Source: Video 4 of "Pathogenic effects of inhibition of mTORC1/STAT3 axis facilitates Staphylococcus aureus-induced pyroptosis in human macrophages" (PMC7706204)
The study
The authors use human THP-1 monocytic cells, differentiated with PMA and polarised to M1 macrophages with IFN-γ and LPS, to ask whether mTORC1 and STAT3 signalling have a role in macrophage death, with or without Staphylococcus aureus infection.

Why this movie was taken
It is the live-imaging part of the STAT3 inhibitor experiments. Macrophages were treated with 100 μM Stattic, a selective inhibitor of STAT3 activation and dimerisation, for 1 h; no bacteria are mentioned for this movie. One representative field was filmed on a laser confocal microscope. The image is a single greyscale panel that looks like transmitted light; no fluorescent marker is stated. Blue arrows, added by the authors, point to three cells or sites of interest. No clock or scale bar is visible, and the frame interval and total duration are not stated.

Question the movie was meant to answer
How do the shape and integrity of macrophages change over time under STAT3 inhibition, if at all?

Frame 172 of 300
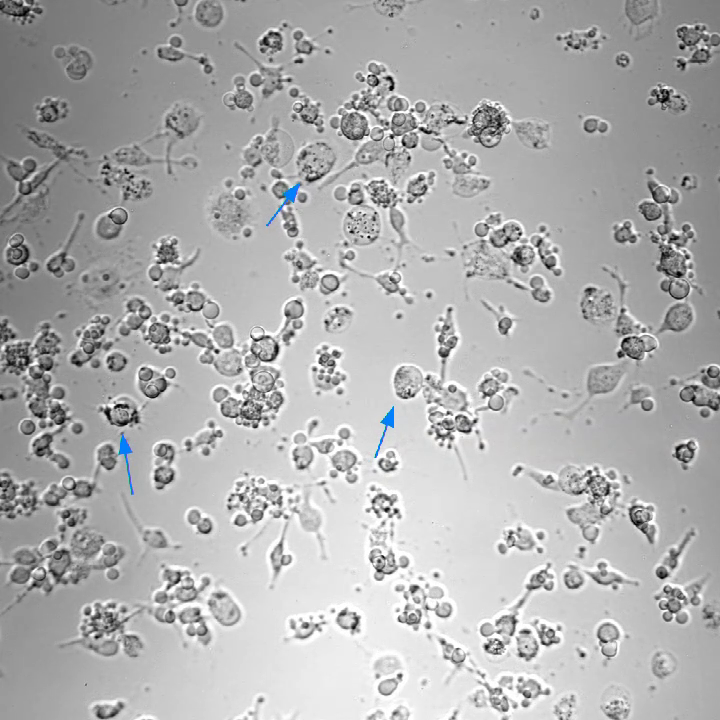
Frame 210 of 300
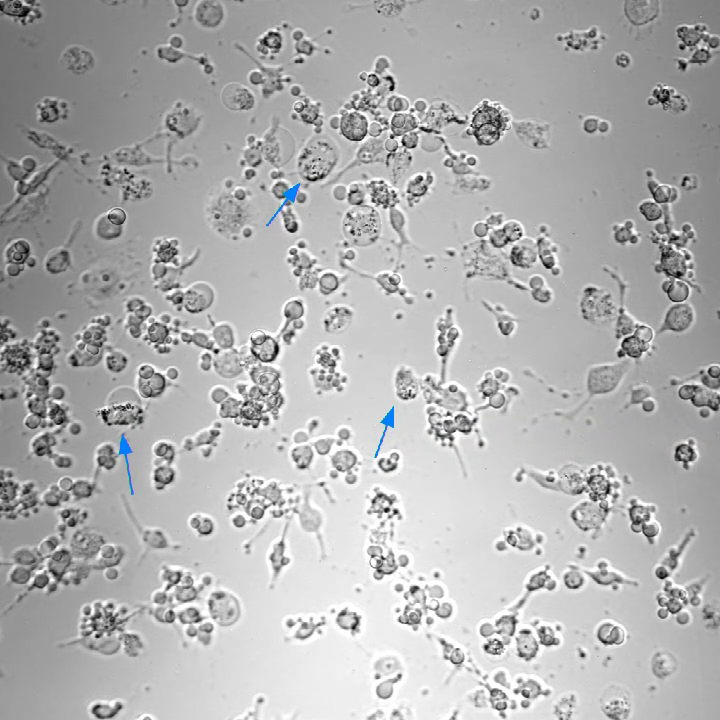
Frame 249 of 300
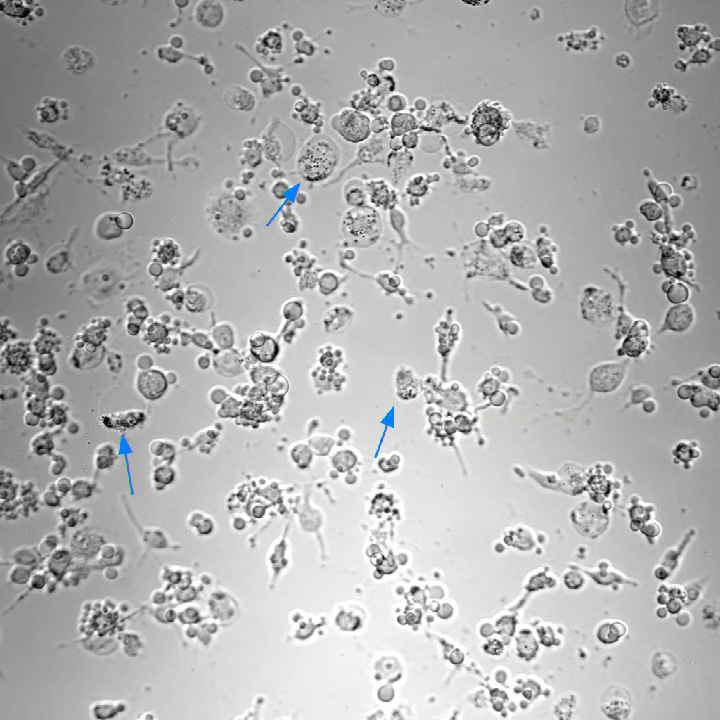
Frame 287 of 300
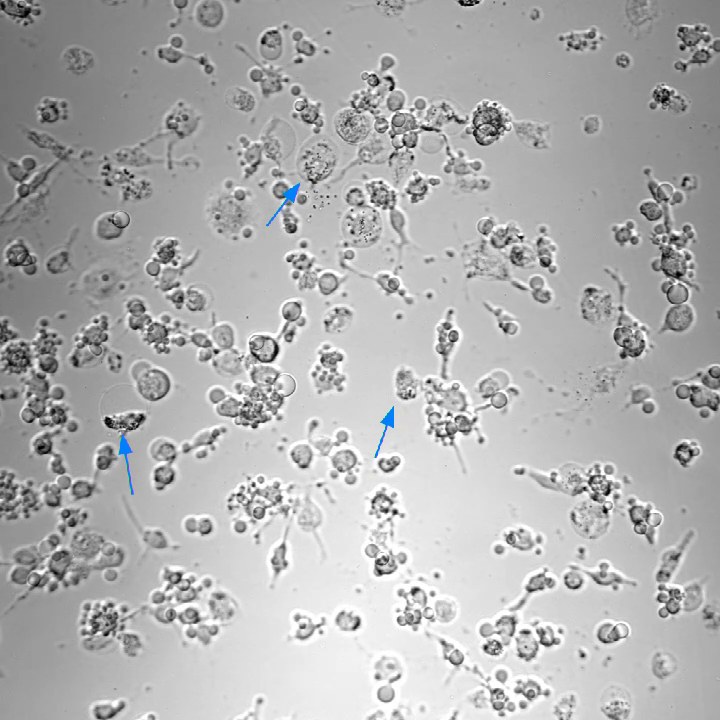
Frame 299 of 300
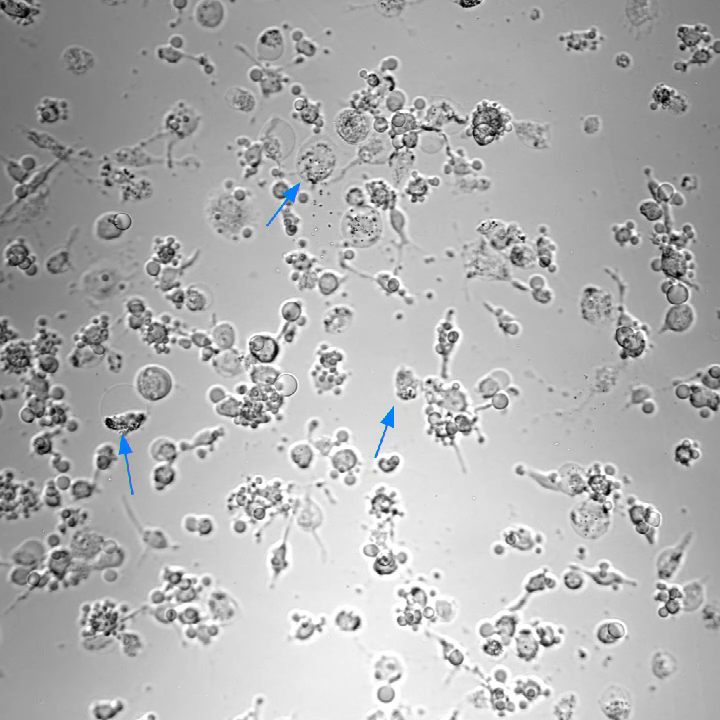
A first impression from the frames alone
Granules become mobile long before they spill, and the round envelope survives the spill. Seen: according to the frame-by-frame notes, granules start to jostle around 190 and appear outside at about 277. The sheets show granules just below the cell by 287 with the round outline largely kept. A hole that passes granules would be expected to release osmotic pressure and collapse the envelope, as in neighbouring cells. Inference: the interior turns fluid first, then a local tear opens in a membrane that is no longer under much tension or is held up by residual structure.

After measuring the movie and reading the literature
Dying cell's loosened granules exit at one spot
In one dying macrophage the granules began to move long before some of them streamed out from one spot at its edge, and most of the round outline stayed in place afterwards.

First, what is missing: no dye entry, organelle marker, granule tracking, gasdermin test or untreated movie was available, so cause and mechanism are untested. Seven cells were viewed closely; three spilled granules, two of those kept their outline, one exit could be placed at a single spot, and only one cell has both onset and spill dated.

That cell is the upper arrowed macrophage. It is almost frozen inside until about frame 184. Its upper-left membrane lifts into a balloon (rim 17 to 22 px), and at frame 194 decorrelation between successive images jumps from a baseline below 0.01 to 0.26, later above 0.5. About 33 new images later, at 274-277, a dark knot on the lower rim protrudes and granules appear below it. Outside spots rise from 2-3 to 26. The outline largely stays: one sector retracts by about 6%, the left does not, and right rim contrast halves. The reader's observation is therefore right, with onset at 194.

The interpretation is partly supported. Loosening long before the spill is seen, and it does not force a spill: the cell below is mobile from frame 47 and stays whole. A single source points to a local opening. Lost tension is less secure, since the outline retracts a little at the spill.

The rapamycin movie gives one further case. A balloon cell with mobile granules releases a cloud on its right at about 149, and the rim falls by about 5-8% at once and 11-17% later. The outline persists, but faded and flattened on that side, so a single hole is not shown there. Some residual pressure fits both cells better than a slack membrane.

Other cells limit the claim. One Stattic cell spills and loses its outline, the central arrowed cell shrinks with no visible plume, and a cell in the second Stattic movie ruptures with no clear plume. Inside and outside granule counts also do not balance exactly.

The paper, as searched, reports only swelling, large bubbles and lytic cells, and Fig. 6f shows stills. The nearest work, PMC6294780, already has organelle damage and swelling before rupture, then contraction. PMC10611922 reports organelles retained in corpses. What is left as new is small: visible loosening well before granule exit, with the shell kept, in single cells of unproven death mode; Stattic has other targets.

The deciding test is a faster movie with dye entry and lysosome or mitochondrial markers, with and without gasdermin D.

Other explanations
1. Granules come from another cell or floating debris: about 2%. Against: the plume begins at the knot and moves away from it. For: inside and outside counts do not balance.
2. Motion is focus change or noise: under 3%. Against: a blebbing cell and the background read 0.97-1.00 from 187 on.
3. Active transport, not passive motion: about 15%. Against: it persists in a swollen, static neighbour. MSD not possible, so not excluded.
4. Shell still under pressure, with the hole small or partly plugged by the knot: about 35% as an added feature. For: small one-sided retraction, knot stays. Against: release goes on to about 299 and contrast keeps falling.
5. The shell is a bleb and the opened part is the cell body: about 15%. For: swelling is eccentric, on the side away from the knot. No membrane marker to decide.
6. Wider membrane failure rather than one hole: about 20% here. For: rim contrast halves; in the rapamycin cell the right rim flattens and fades; the right-hand Stattic cell loses its outline.
7. Gasdermin pyroptosis versus unspecific necrosis from 100 μM Stattic: cannot be told from these pixels. One rapamycin cell is too few to settle it.

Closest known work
Nearest: PMC6294780 (opened), single pyroptotic mouse macrophages: organelle damage and swelling (30-50% by volume) precede rupture, then contraction. Same: order and contraction. Left as new: label-free granule mobility long before spill, and an exit spot, in one cell.
PMC10611922 (opened): organelle markers stay in pyroptotic corpses. Same: kept architecture. Differs: organelle-sized granules leave here, but their identity and the death mode are unknown, so it is not a contradiction yet.
PMC5682879 (opened): permeabilisation, arrest of cell movement and swelling come before lysis, with cytosolic dye loss from 4-5 min. Differs: scores cell movement, not granules.
Not opened, abstract opening only: PMC7948742 (Stattic has STAT3-independent effects); PMC13345548 (preprint, calpain-ALIX step to terminal membrane damage). Ten searches found no report of this sequence in what was returned; that is not proof of absence.

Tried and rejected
Granule MSD: about 2 of 5 frames are new and granules are crowded, so tracks could not be linked; correlation at several lags was used: 0.49/0.40/0.36/0.35 at lags 1/2/4/7. First disc for the upper cell was off-centre and replaced. Circle fit dropped because the shell is not round and touches neighbours. Rapamycin counts are noisy: 1-5 before, 4-10 after, and a few particles lie outside before the spill. Rapamycin mobility onset is confounded by rounding at about 42-70; its rim at 20-40° is unreliable after about 155-190. The reader's contrast with collapsing neighbours holds only in part: the central arrowed cell shrinks at 177-188 with no visible plume, the right-hand cell spills at about 280 and loses its outline by 285, and a swollen granular cell at the lower left of a check does neither.

